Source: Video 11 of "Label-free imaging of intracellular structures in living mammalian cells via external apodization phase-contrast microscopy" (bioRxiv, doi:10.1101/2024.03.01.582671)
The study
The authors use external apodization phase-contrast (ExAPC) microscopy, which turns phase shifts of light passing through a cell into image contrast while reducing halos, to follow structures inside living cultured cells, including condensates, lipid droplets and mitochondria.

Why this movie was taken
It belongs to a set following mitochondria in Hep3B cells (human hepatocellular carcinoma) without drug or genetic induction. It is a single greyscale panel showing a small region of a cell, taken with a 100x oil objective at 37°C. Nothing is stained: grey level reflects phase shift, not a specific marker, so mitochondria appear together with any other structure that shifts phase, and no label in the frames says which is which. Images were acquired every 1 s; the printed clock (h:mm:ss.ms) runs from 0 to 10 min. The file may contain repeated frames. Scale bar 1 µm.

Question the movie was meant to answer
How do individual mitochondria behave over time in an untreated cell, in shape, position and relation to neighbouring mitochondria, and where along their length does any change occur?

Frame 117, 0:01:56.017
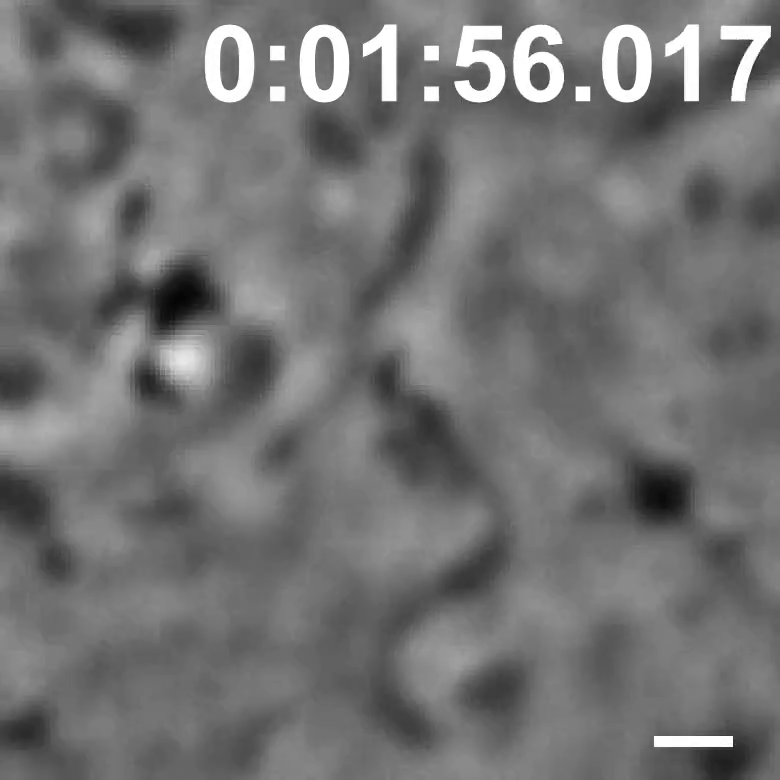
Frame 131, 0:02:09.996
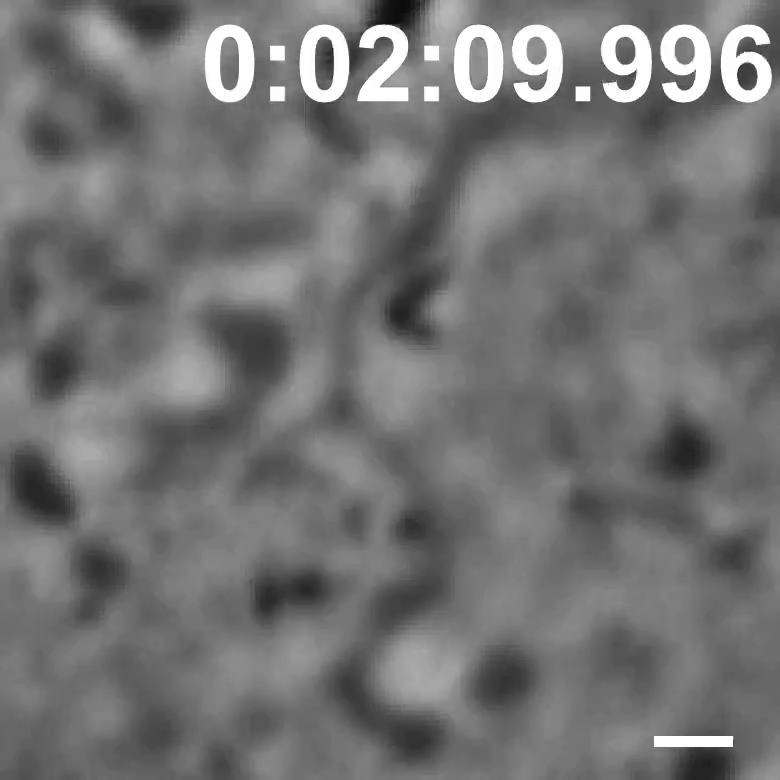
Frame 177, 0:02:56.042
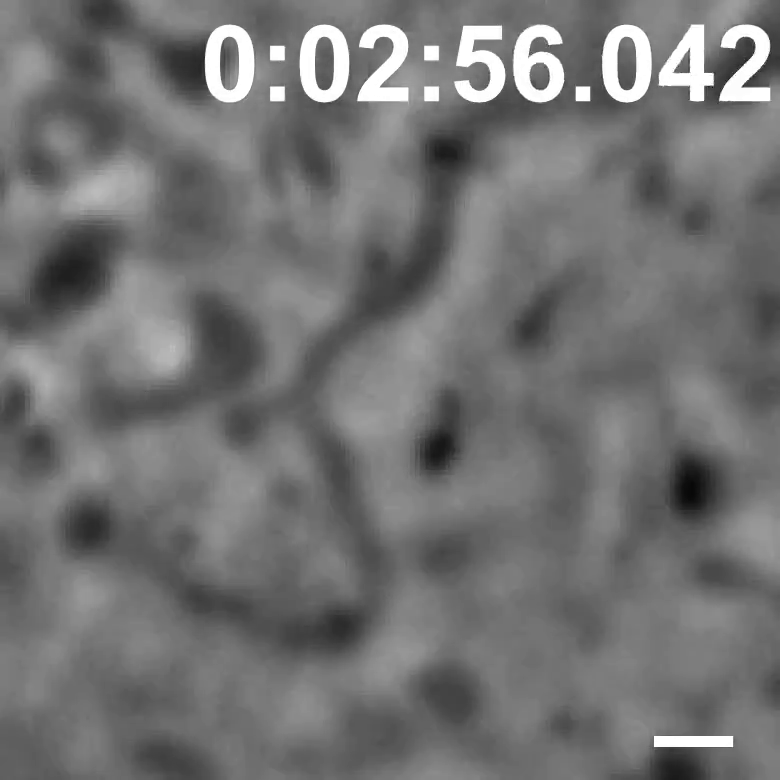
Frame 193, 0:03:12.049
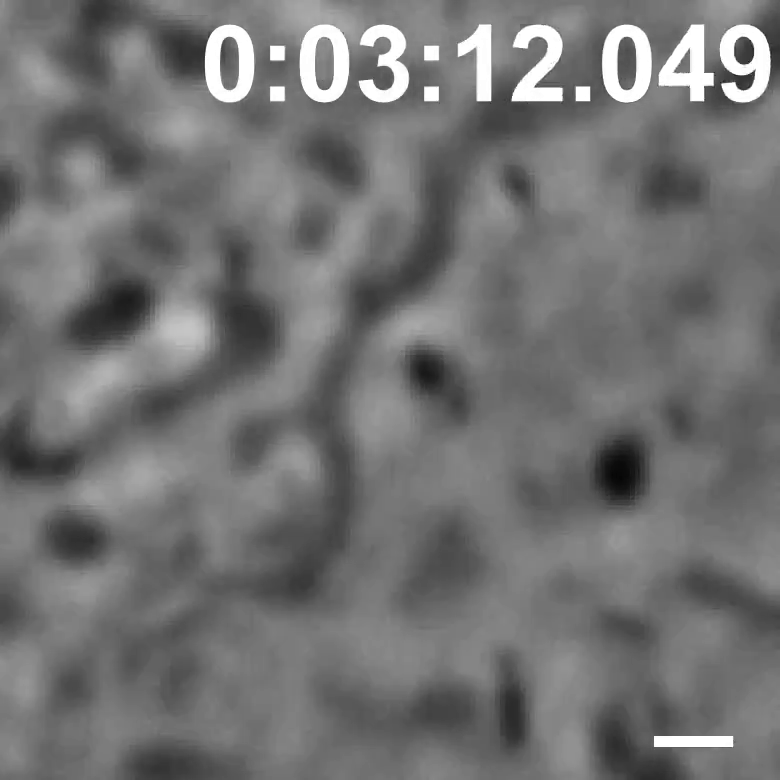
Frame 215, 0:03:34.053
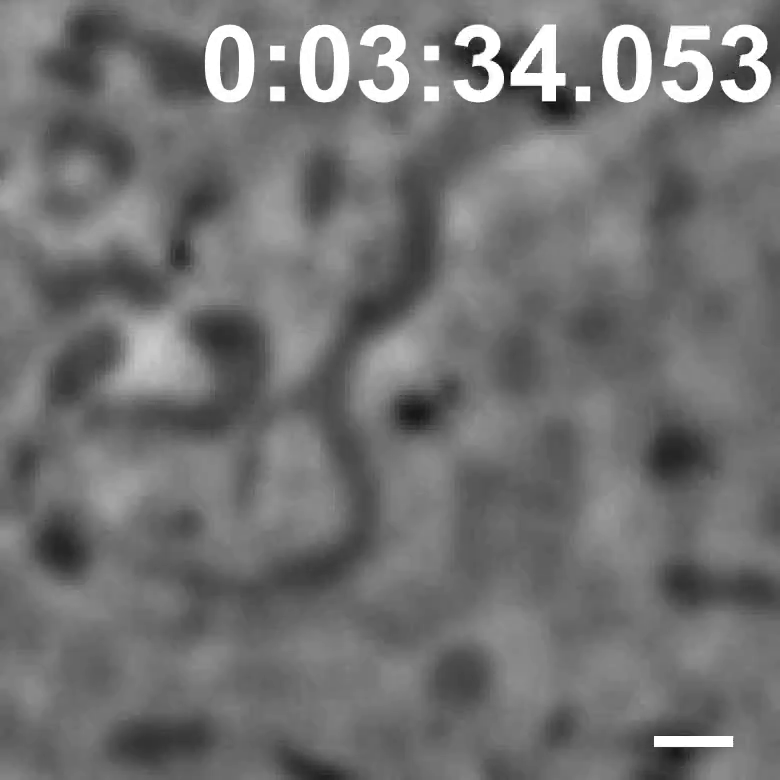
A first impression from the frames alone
The tubule appears to exchange one end for another: side fusion, loss of its original end, then thinning close to the same place. Seen: the central mitochondrion's tip joins the tubule's flank by about frames 118-131. The tubule's original lower end becomes the side branch and appears to separate at 286-298. The path to the acquired arm thins or gaps at 440-463, apparently within roughly half a micrometre of the earlier junction in the image. Inference: this is more than fusion followed by reversal. The tubule would have swapped its distal segment for one from another mitochondrion, with the join remaining a weak place. Established: mitofusins and OPA1 join membranes and Drp1 divides them. Whether a recent join biases later division is not answered here.

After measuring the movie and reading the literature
A mitochondrion appears to swap one end
In one unstained cell (one event, 1 of 4 movies examined) a mitochondrion appears to join a neighbour by its side, lose its own original tip and keep the neighbour as its new tail; the tail later thins at several places, and this single case cannot show that the join stayed weak.

Two tests the claim needs cannot be run: matrix mixing and division machinery are unlabelled. A third, a contrast break marking release of the side arm, was run and did not show one. What follows is one event in one movie.

The first reader described three steps: a mitochondrion joins the flank of a slender tubule, the tubule's original lower end becomes a side branch and detaches, and the new path thins close to the join. The first is well seen, the second is seen by eye with its moment hidden, and the third is there but its suggested meaning is not established.

The neighbour's tip touches at frames 91-95, withdraws, and returns at 111-117. Granules cover the contact until about 135; from 143 a smooth three-armed figure is visible. The joint then matches the rest of the tube: 1 of 41 frames at background over 181-262, and no dip at 221-262. Fusion is the best reading; tight overlap is not excluded.

The original end remains as a side arm of about 2 um through 261, and by 297-307 a separate rod lies beside the tube. After about 317 the rod's identity is uncertain. The net effect is an apparent exchange of ends.

The gap at 449-463 lies 0.3-0.5 um from the old junction. For a weak join: a dip near 0.5 um was present at 315-350 and again in most of 437-521. Against: the stretch was intact in 18 of 18 frames at 401-435; the dip lay at 1.0-1.3 um during 351-435; the first deep dip was near 2 um; another near 2 um is as deep or deeper in most of 437-521; and the arm ends as beads. With two dips, 29% of the path, or 45% of the acquired arm, would be as close to one by chance. Focus may explain the fading at 299-369, which would remove that period from both sides of the argument.

The paper uses this event in Figure 6F, ending at 4:00 with the arm attached; the text and legends read do not mention its loss or the beading. The nearest paper opened, PMC3486901, treats tip-to-side fusion and fission as standard network reactions. Fusion followed by fission is catalogued (PMC3359327), and shared sites at ER nodes are described (PMC9725753). What remains is a live example in which the arm lost is not the one gained, an expected outcome of a three-way junction. It was not found in Videos 9, 10 or 12 (0 of 3). Modest interest.

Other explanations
(a) Overlap or tethering in projection without fusion, about 0.2. For: unlabelled, granules over the join, earlier touch-and-withdraw at 91-99. Against: smooth three-way figure by eye from 143 to about 263, with no dip across the join at 221-262.
(b) The join remains a weak, fission-prone place, about 0.2. For: dip near 0.5 um from the join at 315-350 and again at most of 437-521. Against: full thickness at 221-262; 0/18 thin frames at 401-435; dip at 1.0-1.3 um during 351-435; an equally deep dip near 2 um; chance proximity 29-45%; the elbow is also a bend.
(c) Focus: the arm leaves the focal plane and returns. About 0.5 for the 299-369 fading, 0.2 for 449-463. For: contrast recovers and the gap fades rather than pinches. Against: later beads are sharp. If true, the 299-369 counts say nothing about thickness, either for or against (b).
(d) Passing granules or the neighbouring mitochondrion alter the profile at 287-295 and 435-463; contributory.
(e) The side arm retracts and the rod is another object, about 0.2. For: arm shortens at 265-289 and no clear break was measured. Against: a rod is seen at the arm's place through 285-307.

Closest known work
Nearest opened: PMC3486901 (passages). Tip-to-side fusion and matching fission as reactions at degree-3 nodes. Same: making and resolving three-way junctions. Differs: graph model from still images; does not follow which arm leaves. What is left as new: one live, label-free example in which the arm lost is not the one gained.
PMC3359327 (passages): fusion then fission is 0.24 of paired patterns in HeLa. Same: the sequence. Differs: 15 s frames; passages read do not say which arm is lost.
PMC9725753 (passages): tip-to-middle fusion is 63 of 85 fusions in control U-2 OS cells; citing Abrisch 2020, fission and fusion recur at the same ER-defined nodes. So fission near a former join would itself not be new.
PMC10052876 (passages): SLC25A46 foci at branch points and at virtually all fusion and fission sites.
PMC13627768 and PMC11853634 (search abstracts only): mitochondrial pearling, including light-induced.
Liu 2009 (cited by the source) and Abrisch 2020 could not be opened under the ids tried.

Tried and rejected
Join as the single weak place: not supported (other dips equally deep), though a dip near 0.5 um recurs. Timing of arm release by path contrast: inconclusive, no distinct break. Duplicate or spliced frames and global blur: none found in kept frames. Chance closeness of gap and join: 29-45%. Second end swap in Videos 9, 10, 12: none identified by eye. Not run: automated matching over many fusions, since the set contains one end-to-side movie.

